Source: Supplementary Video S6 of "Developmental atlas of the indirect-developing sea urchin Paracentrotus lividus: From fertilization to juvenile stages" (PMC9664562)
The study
The authors describe and stage the development of this sea urchin from fertilization to juvenile, using live light microscopy and, where needed, confocal microscopy of fixed specimens. The swimming larva is bilateral; the future five-rayed adult forms inside it, on the left side of the stomach, as the rudiment.

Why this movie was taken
To record metamorphosis in a live specimen. Competent larvae (about 30 days old or more) were induced with dibromomethane and placed singly in agarose wells of filtered seawater. Single bright-field panel, greyscale, no fluorescent marker. Z-stacks with 20 µm steps were taken every 1 min for about 2 h; images were merged into projections when needed. No clock is printed. Scale bar 200 µm. At the start the larval arms, marking the ventral side, point to the bottom left; the vestibular pore, a hole in the left larval epidermis in front of the rudiment, is on the opposite side. The curved line around the field is probably the well edge.

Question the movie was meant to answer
How do the shape, outer tissue and appendages of a competent larva change over time after induction, and where on the body?

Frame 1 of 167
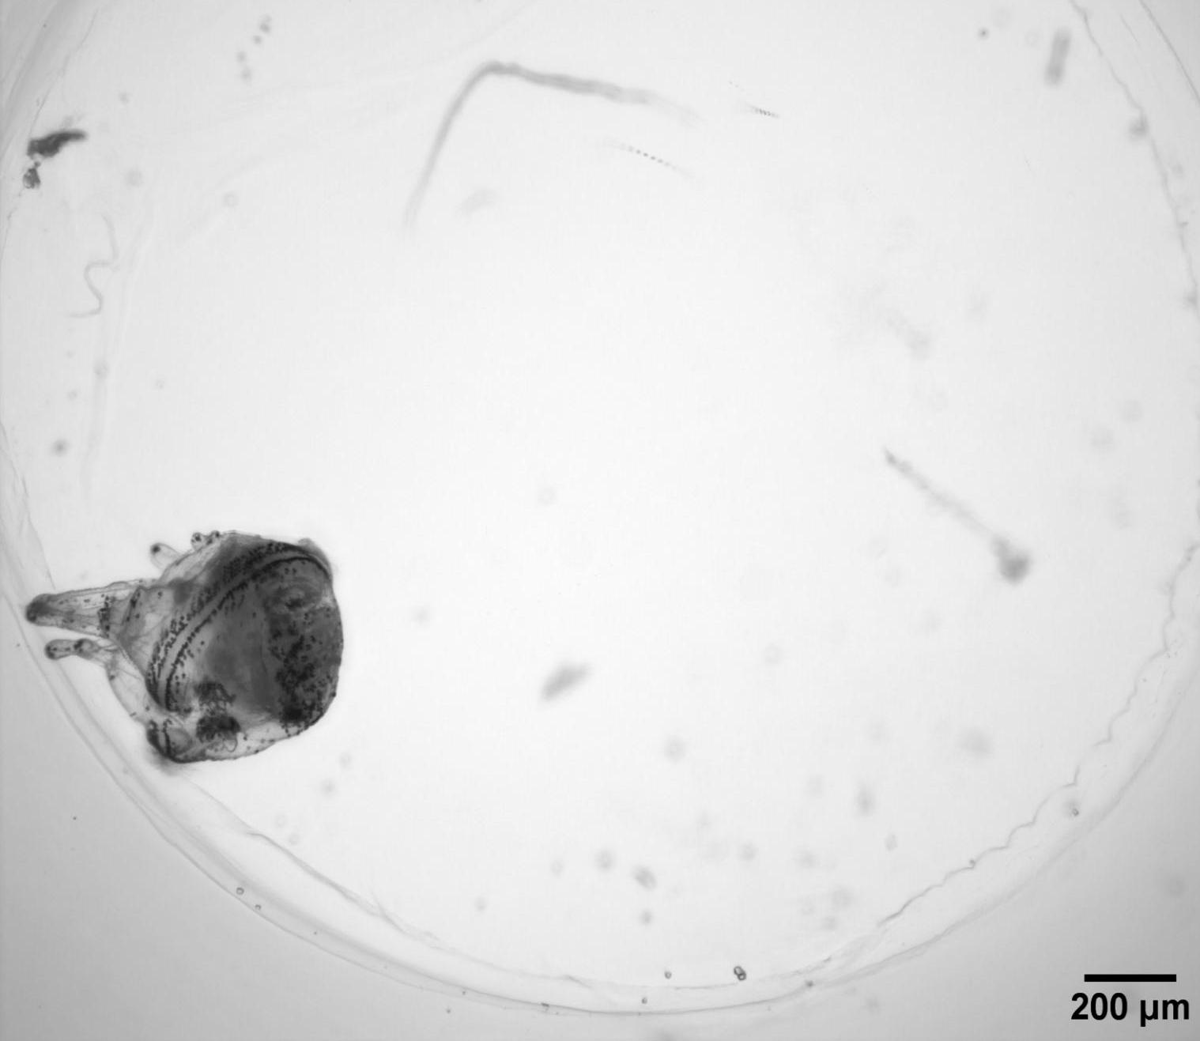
The animal is a competent larva carrying two bodies at once: a swimming, feeding, bilateral larva and, beside the left of its stomach, a five-rayed juvenile rudiment folded into the vestibule. Larval epidermis stretched over skeletal rods forms the arms, and ciliated bands drive swimming and feeding. The rudiment already holds the future tube feet and spines, so metamorphosis is largely a rapid unpacking of prebuilt tissue. In other sea urchin work, settlement cues act through the larval nervous system; dibromomethane, a compound associated with algae, substitutes for that cue here. The rudiment is then expected to emerge through the vestibular pore while larval tissue collapses, and the movie tests when and where that happens.

For now the larval body plan is still in place. The epidermis encloses a body roughly 0.4–0.5 mm across, and dark-tipped arms still project from the ventral side. Curved rows of dark granules, probably pigment cells along ciliated bands, cross the body. The dense interior probably combines stomach and rudiment, which absorb and scatter more light than the thin arms. No juvenile appendage clearly protrudes opposite the arms. The arms look short for a competent larva, so retraction may already have begun, although foreshortening or individual variation could also explain this.

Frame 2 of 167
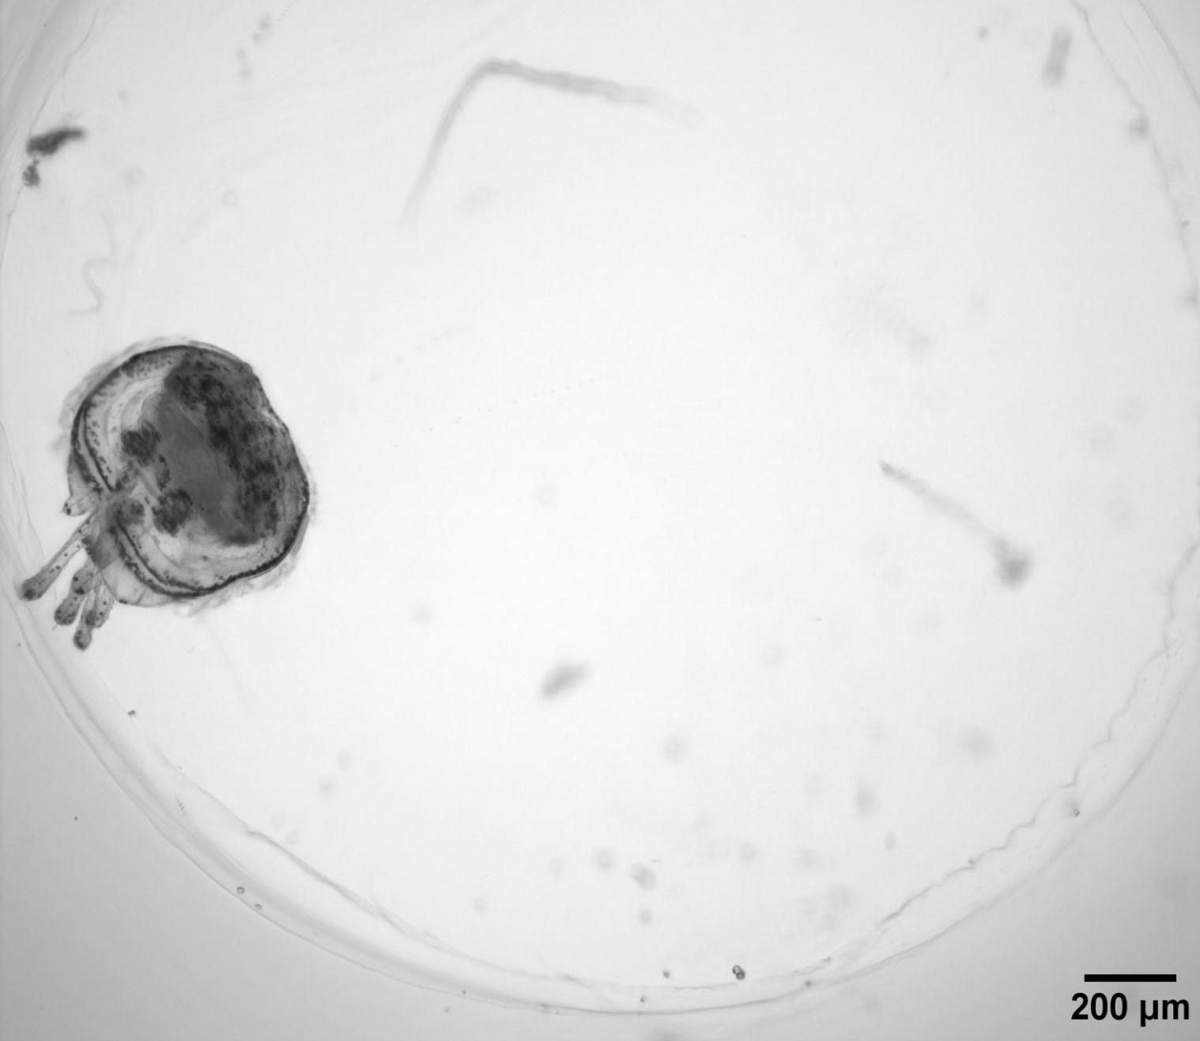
The larva is still swimming, so its ciliated bands are working and larval physiology has not yet shut down. In about one minute the whole body travelled roughly 400 µm and rolled to show another face. A soft fringe now lines much of its margin, just outside the pigmented rows. This is probably beating cilia blurred by the exposure, which supports the earlier reading that these rows follow ciliated bands, likely including the enlarged swimming bands (epaulettes).

The apparent changes in body outline and the regrouping of the arms are best explained by this turn, since an intact larva simply seen from another side would look like this. From the new angle the arms are still short and club-tipped, which makes foreshortening alone a weaker explanation; early retraction or individual variation remains possible. The body edge opposite the arms has a shallow notch, perhaps near the vestibular pore, but no tube feet or spines have emerged.

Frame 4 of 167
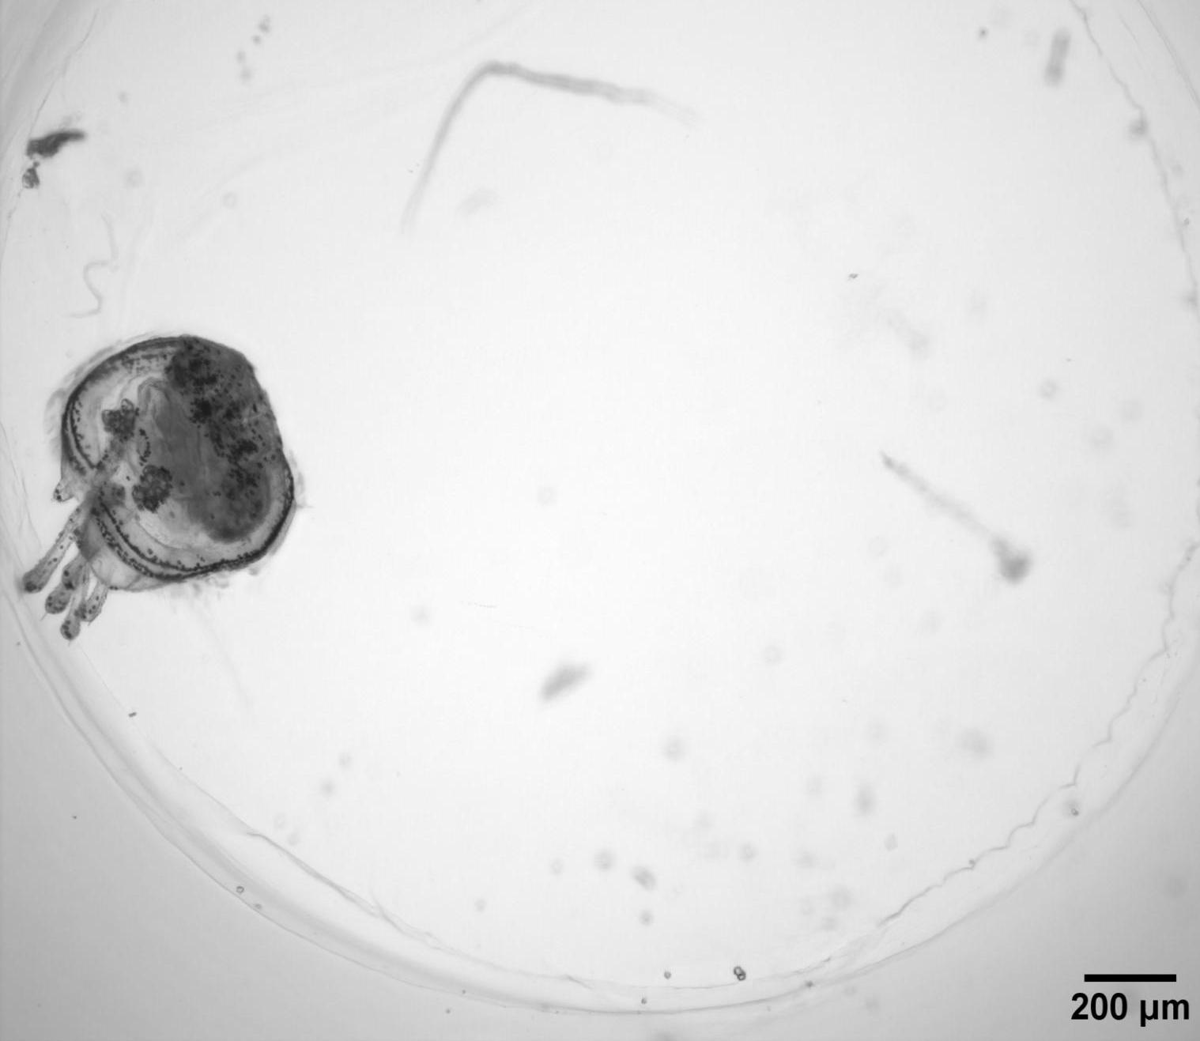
The larva has almost stopped travelling, but its swimming machinery is still running. The ciliary fringe persists along the bands, while the body shifted only about 30 µm in two minutes, against roughly 400 µm in the minute before. The arm tips lie close to the well edge, so the larva may simply be held there, its cilia pushing against the wall. A settling response to induction is also possible, but two minutes cannot separate the two.

Two pigmented bodies near the arm bases are most likely pedicellariae, small three-jawed pincers that belong to the future juvenile but already sit on this larva's outer surface; one shows its jaws as paired clear loops. They moved farther than the body outline, which favours a slight roll. The shallow notch opposite the arms flattened over this interval, but because of that roll it is not yet a secure landmark for the vestibular pore. Rudiment or muscle movement beneath the epidermis could also have pushed it out. The arms keep about the same length, so no active retraction is visible, and no tube feet or spines have emerged.

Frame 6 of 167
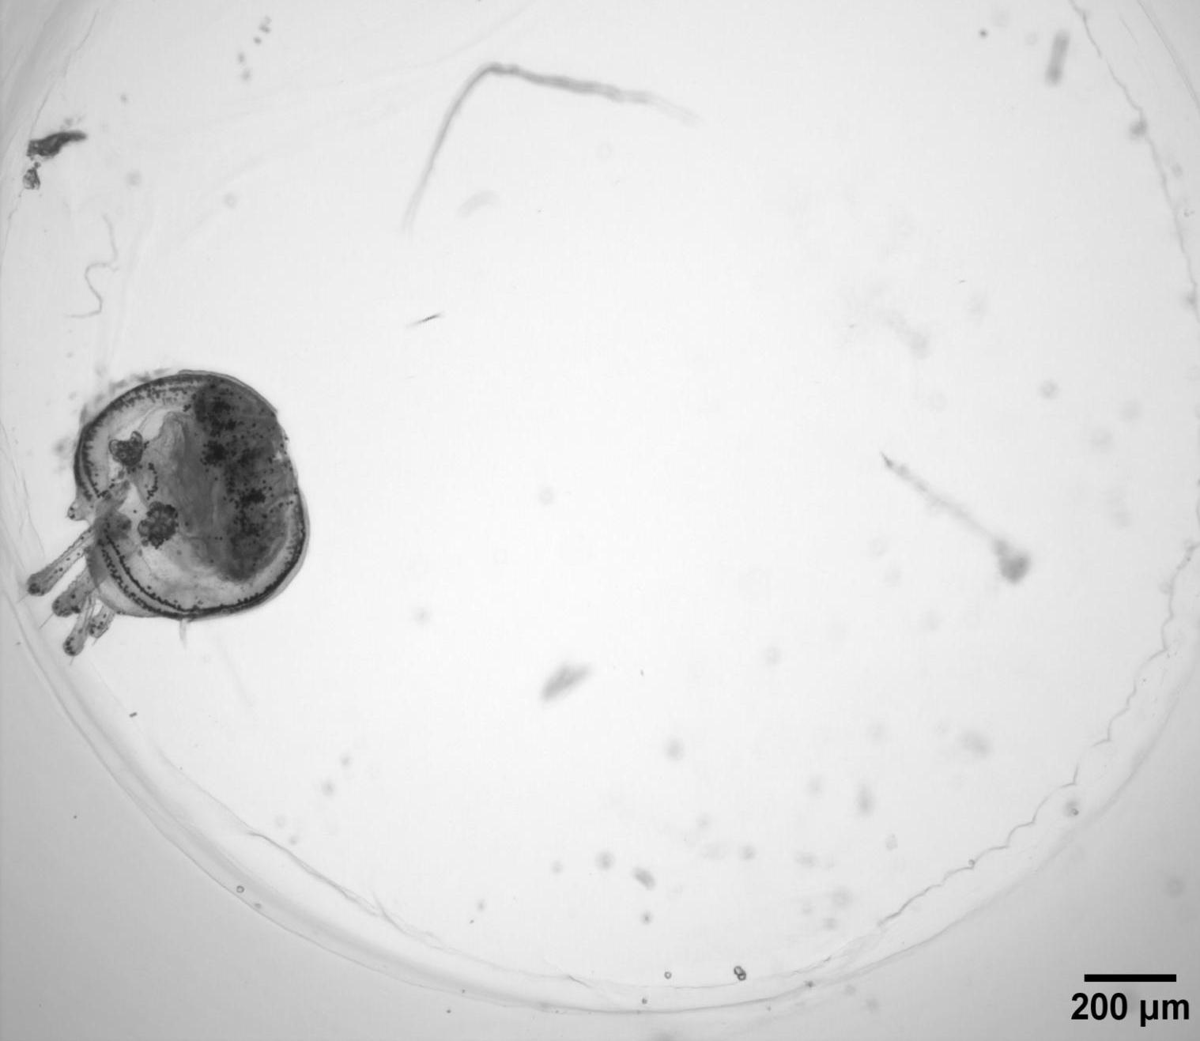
The larva remains nearly stationary, with its arm tips still beside the well edge, while the rest of its body swings around them. The body and both pedicellariae shifted about 75 µm over two minutes, but the arm tips moved much less. Contact with the wall, with cilia still driving the body, probably explains this pivot better than arm retraction, since the arms changed angle and show no clear collapse.

Opposite the arms, the larval epidermis now looks more rounded, and its margin has a small ragged indentation with a short crease nearby. The irregularity was already present a minute earlier, so it may mark the edge of the vestibular pore, where the rudiment should emerge. Pressure from the rudiment could be rounding this side, but the continuing roll could also bring the opening into profile. Ciliary blur persists along part of the margin, and no tube feet or spines are visible, so the larval body plan is still intact.

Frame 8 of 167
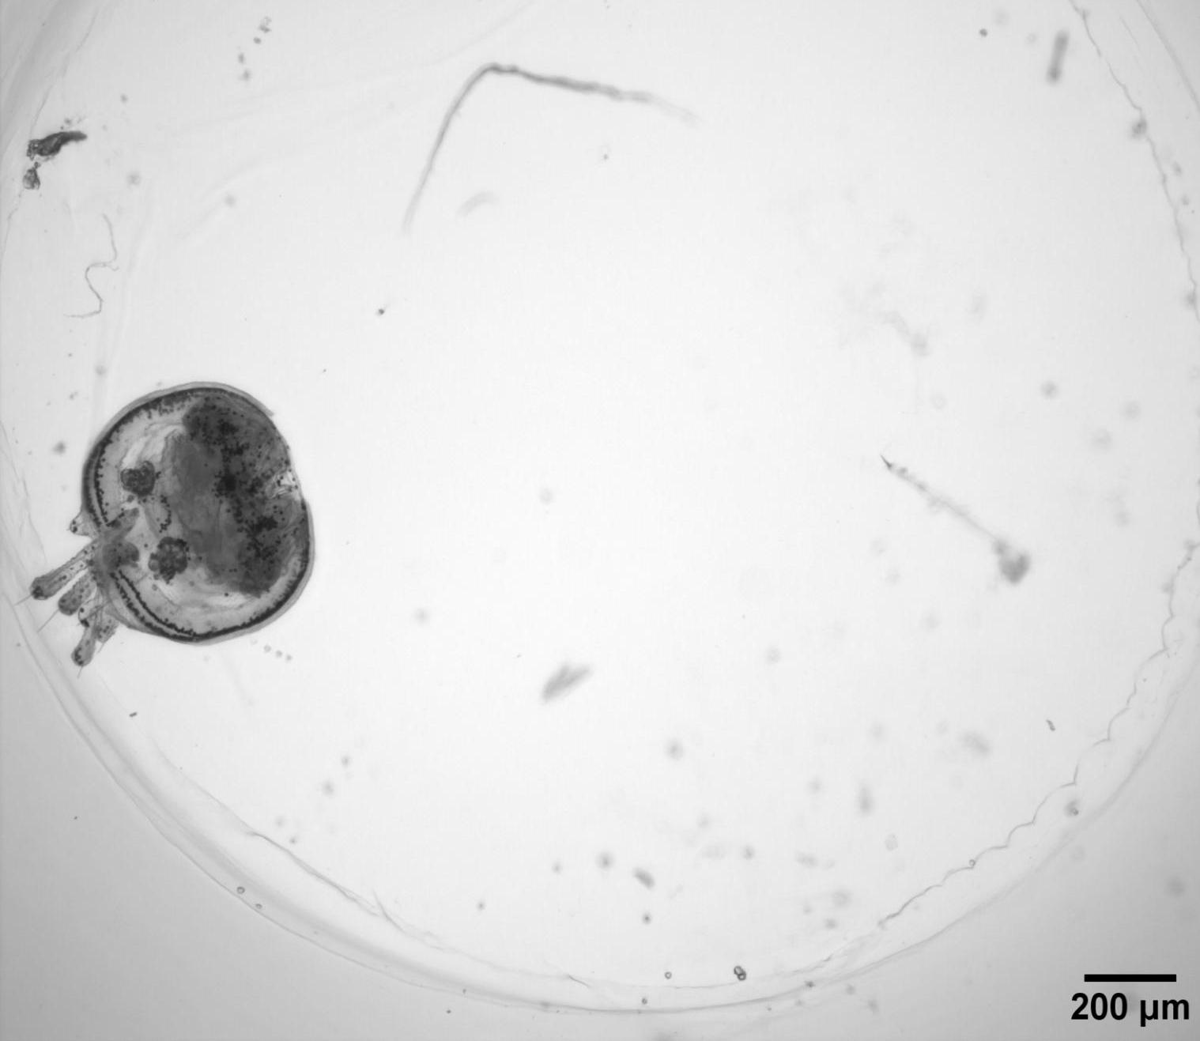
The rudiment has probably pushed part of itself through the vestibular pore and drawn it back, the first sign that the juvenile is moving independently of the larva. Midway through the interval, the side opposite the arms bulged and a clear, square-ended stub stood about 50 µm beyond the epidermis; now only a ragged, translucent notch remains. The blunt end fits a tube-foot disc or juvenile spine tip, though a flap of pore-edge epidermis is possible. Competent urchin larvae are known to extend tube feet to probe surfaces before committing. The quick reversal fits muscle or hydraulic action, not growth, and strengthens the reading of the notch as the pore.

Fine bare points project beyond several arm tips, probably skeletal rods. Exposed rods would mean that epidermis has already drawn back, favouring early retraction as the reason for the short arms, although arm length barely changes here. The body still pivots slowly around its arms, and most larval epidermis remains intact.

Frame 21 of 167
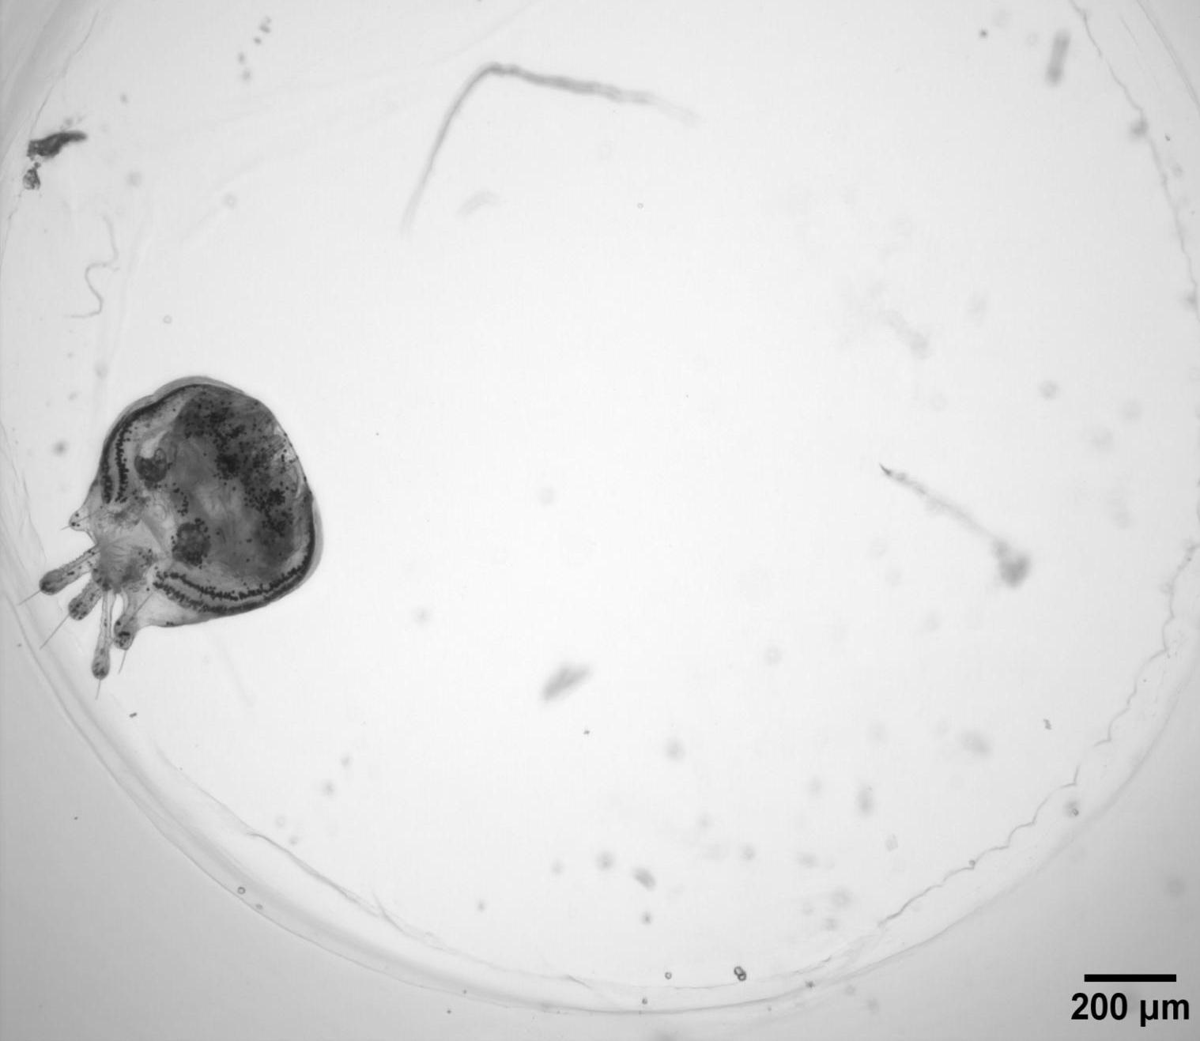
The rudiment is probably still probing through the vestibular pore without committing to emergence. Three minutes into this 13-minute interval, two small projections stand out at once, one at each edge of the pore area and about 150 µm apart; a minute later only a low swelling remains. The side swells again briefly around frame 14, and at frame 17 a single hooked lump stands a few tens of micrometres out and is gone by frame 18. Each lasts no more than about two minutes. Repetition within the same area strengthens the pore reading, and two simultaneous projections fit separate tube feet or spines moved by pressure and muscle better than one appendage, although flexing of the pore rim remains possible.

The larval body is also changing shape. Its rounded flanks now taper toward the arm bases and the arms splay, mostly within the first half of the interval and then persisting. Contraction of larval muscle or epidermis could do this, but the paired pigmented bands also shifted, so some is roll. Rods now extend farther beyond several club-shaped tips, supporting early withdrawal of arm epidermis, though the arms have not collapsed. The ciliary fringe persists, so most larval tissue is still intact.

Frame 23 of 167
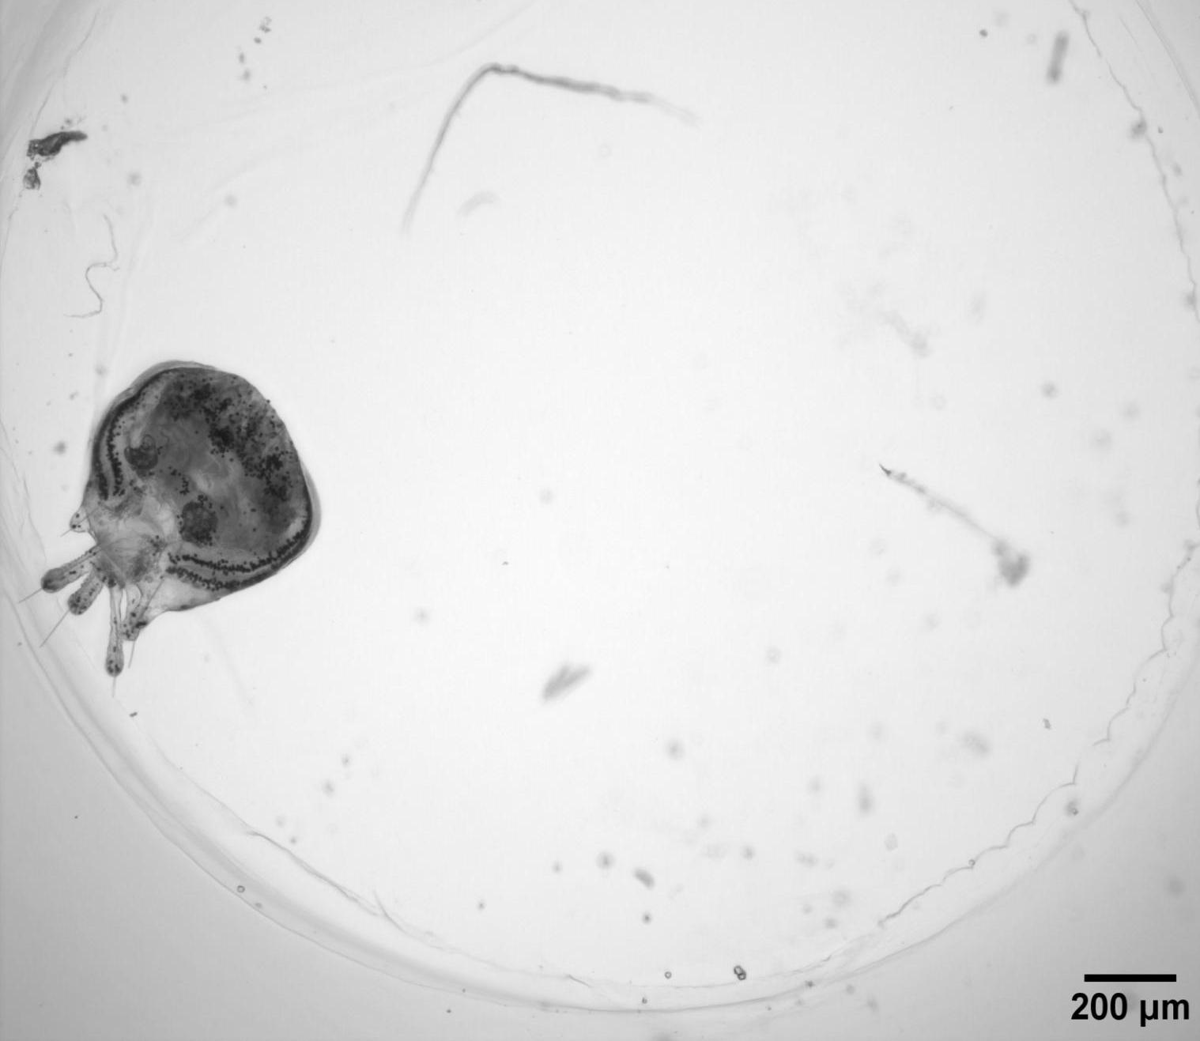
The pore region is still cycling between opening and closing, so the rudiment remains uncommitted. The ragged notch becomes a paler, more open gap within the first minute, its rim edged with pigmented granules. By the second minute the larval epidermis forms an almost smooth convex margin there. Contraction and relaxation of the rim, or the rudiment shifting beneath it, could do this in a minute. Because the body also turned, the gap may partly have rotated out of profile. No tube foot or spine emerges.

Most of that turn comes in the second minute: the body swings about 10° while the two arms nearest the wall stay put. The pedicellariae keep their spacing, so this is mainly a pivot, with bending at the arm bases, probably driven by cilia or larval muscle. The arm beside the longest one looks less club-shaped, its rod still bare. That could be continuing epidermal withdrawal, but its changed angle makes this uncertain. The other arms keep their length.

